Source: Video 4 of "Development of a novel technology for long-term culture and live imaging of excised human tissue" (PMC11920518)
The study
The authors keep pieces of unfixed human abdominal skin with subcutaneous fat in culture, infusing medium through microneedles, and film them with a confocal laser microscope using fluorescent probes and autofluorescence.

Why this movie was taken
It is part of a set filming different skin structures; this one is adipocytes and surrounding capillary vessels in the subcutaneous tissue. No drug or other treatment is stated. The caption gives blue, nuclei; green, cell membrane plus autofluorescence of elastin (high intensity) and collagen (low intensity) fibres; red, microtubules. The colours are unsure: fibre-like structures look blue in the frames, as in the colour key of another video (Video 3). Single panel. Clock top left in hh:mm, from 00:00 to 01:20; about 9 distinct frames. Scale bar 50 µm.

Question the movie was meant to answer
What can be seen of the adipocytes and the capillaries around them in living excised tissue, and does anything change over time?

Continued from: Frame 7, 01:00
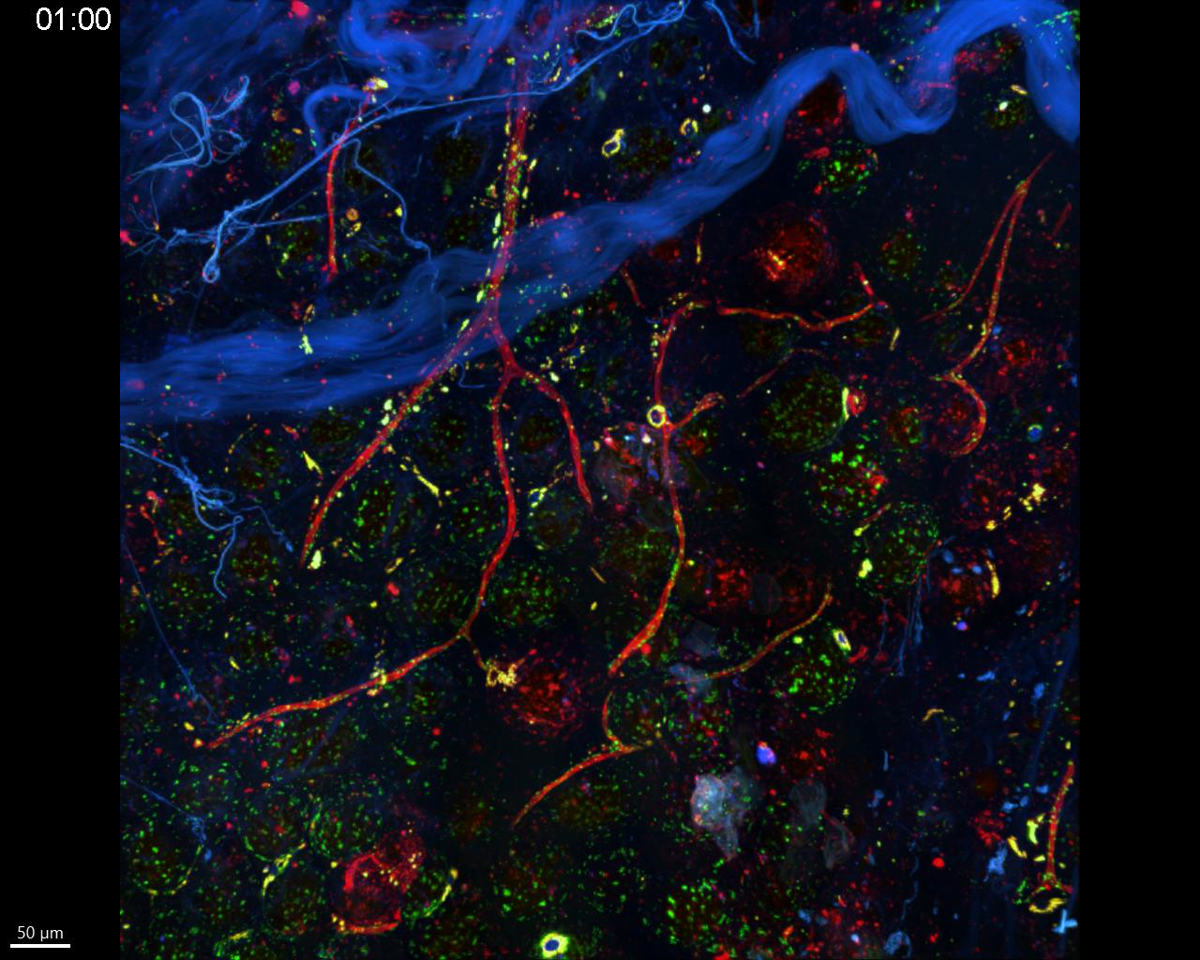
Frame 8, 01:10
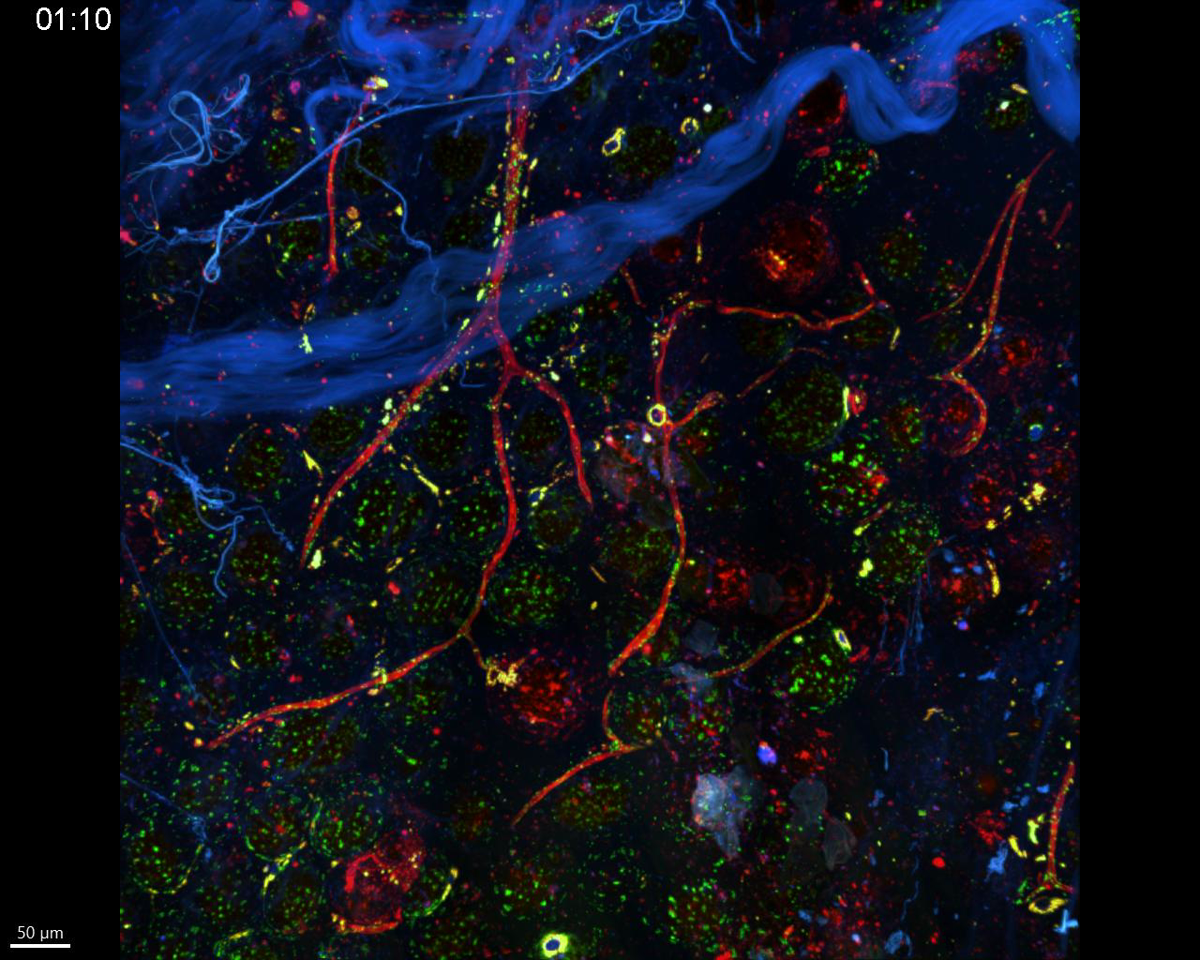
The lobule has almost stopped drifting. The vessel forks, the looped elastin fibre and the ring-outlined body at the branch point hold their positions to within about a micrometre, so the earlier displacement was intermittent. This fits a brief settling of the tissue or a stage shift better than steady swelling. The capillaries keep their calibre and endings, and their wall-associated cells stay put. The small granular body has slowed, moving about 4 µm.

Many adipocytes, especially beside the feeding vessel and below the collagen bundle, stand out a little more crisply. Their puncta lie in the same pattern as ten minutes ago and their size and spacing are unchanged, so they have not grown, taken on lipid or moved their organelles. The gain in contrast is small, and a slight depth change or a difference in video quality explains it better than a sudden, shared rise in probe uptake. Separately, small puncta of probable nuclear signal have become clearer around the rim of a strongly stained adipocyte, where the same sites showed little at forty minutes. They are too small to be adipocyte nuclei; extracellular DNA, stained organelles or probe deposits are possible.

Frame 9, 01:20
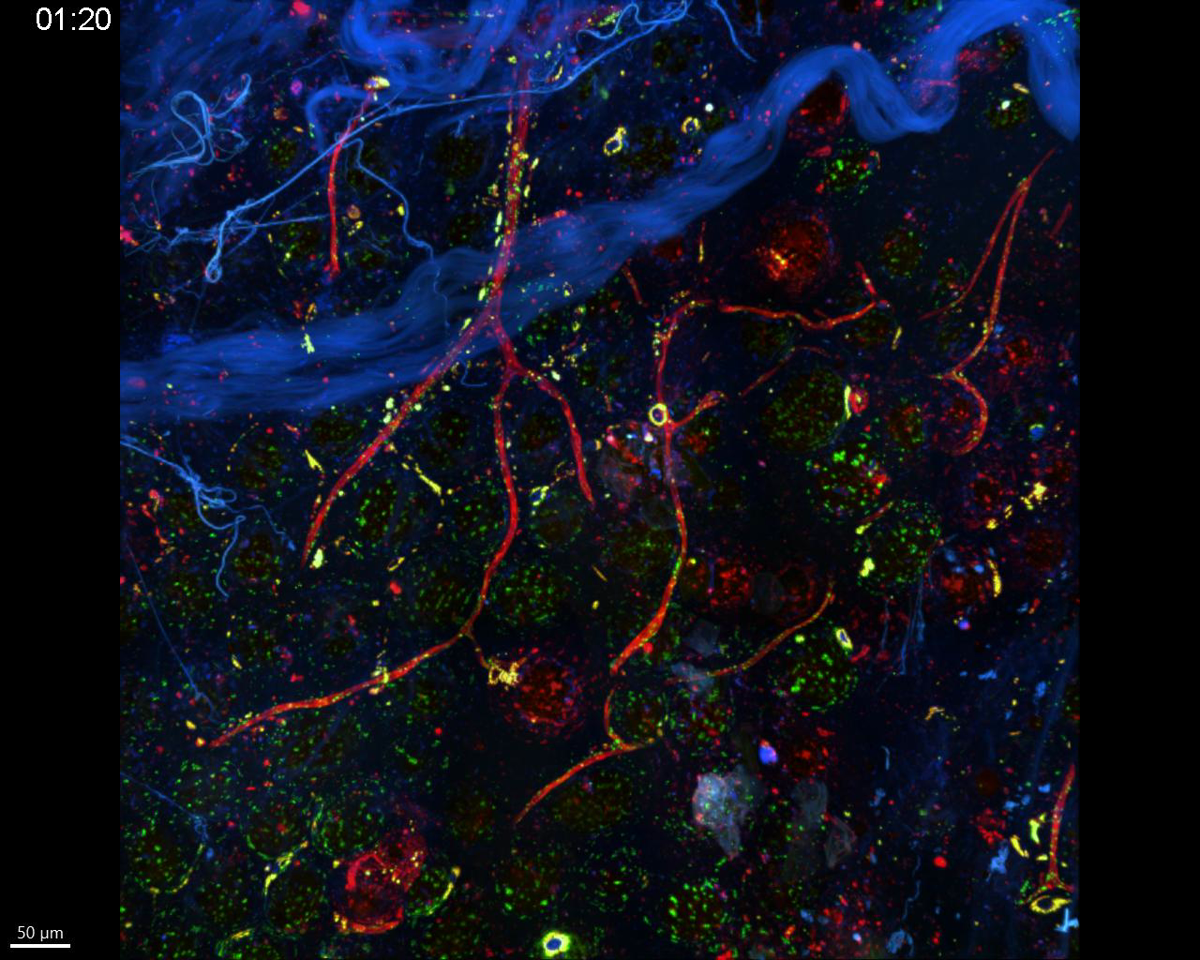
The fat lobule ends the 80 minutes with its architecture intact, and the adipocytes keep the same pattern of puncta they started with, now about a fifth to a half weaker in contrast. They look a little less crisp than ten minutes ago, but the held 01:20 image changes contrast by a similar amount, so video quality alone could account for this. A pattern that stays in place for 80 minutes means most puncta are anchored, or that transport in these cells has stalled; ten-minute sampling would still miss short excursions.

The vessel forks, elastin loop and ring-outlined body shift together by about a micrometre or two, so drift had paused rather than stopped. The capillaries show no growth, retraction or breakage, and the wall-associated cells are not visibly migrating. The small granular body moves only about 2 µm. The small round cell beyond the collagen bundle has nearly tripled its probable nuclear signal since the start, and the puncta around a strongly stained adipocyte persist, so some probe is still accumulating while the collagen and adipocyte puncta fade. The strongly stained adipocytes remain bounded, without spread to neighbours. The excised tissue therefore keeps its structure, but without a viability or metabolic readout, this does not show how active its cells are.

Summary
In this living human fat, capillaries thread between adipocytes whose thin cytoplasmic rims surround large lipid droplets, while collagen bundles and curling fibres, probably elastin, hold the lobule together. In the body, blood in these capillaries supplies the adipocytes and carries released fatty acids away. Excision ended that flow, and infused medium replaces it.

From 00:00 to 01:20 the architecture persists. Adipocytes keep their size and spacing, and the wall-associated cells are not visibly migrating. Puncta over adipocytes and in vessel walls largely keep their pattern but fade, while the vessels' probable microtubule signal stays steady. The whole tissue shifts about 8 µm upstream along the feeding vessel, mostly between 00:40 and 01:00, and the edge moves a few micrometres differently from the centre. Some vessel pieces become visible: a side branch to a bright, branched body from 00:20, and the forked end of an edge capillary from 00:40, with a ring below it by 01:00. These are probably existing structures entering the imaged depth. A small granular body appears at 00:40 and moves independently, about 25 µm in all, slowing from 1 to 0.2 µm a minute.

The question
The movie answers this partly. It clearly shows adipocytes, branching capillaries, wall-associated cells and matrix fibres in excised tissue; 00:00 alone establishes the arrangement. Comparing 00:00 with 01:20 shows that this structure lasts 80 minutes, without visible vessel breakage or adipocyte swelling. Puncta patterns change little even between ten-minute frames, so there is no evidence of organelle transport, although brief movements would be missed. The apparent vessel gains are not evidence of growth, since capillary outgrowth from human fat explants is measured after days (PMC9116416). Viability, metabolism and perfusion are not measured, and the uncertain channel assignment limits naming of individual structures.

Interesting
1. Adipocyte puncta stay in place for 80 minutes while losing about a fifth to a half of their contrast. Vessel-wall puncta fade too, and collagen signal falls by about a fifth, so bleaching is the simplest cause and selective clearing by endothelium is not needed. The stillness is well supported; whether the puncta are anchored organelles, surface patches or stalled cargo is not. Fast z-stacks with lysosome and mitochondria markers, plus a bleaching control, would separate these.

2. A few adipocytes stain strongly throughout without the signal spreading. Around one of them, small puncta of probable nuclear signal emerge by 01:10, and one small round cell beyond the collagen bundle nearly triples its nuclear-channel signal. The rise is clear in that cell because other signals fade; damage, late dye entry or probe deposits could cause it. A membrane-impermeant death dye, with perilipin staining afterwards, would test this, since dying adipocytes lose perilipin.

3. Ring-outlined bodies at a capillary branch and on an adipocyte rim do not crawl, while the small granular body does move. A granule cluster at a capillary end at 00:10 is gone by 00:20, and may also be mobile. The rings could be perivascular cells, resident macrophages, adipocyte nuclei or vessels seen end-on; the moving body could be a small leukocyte or loose debris. Imaging every minute, then staining for CD45, CD68, PDGFRβ and CD31, would distinguish them.

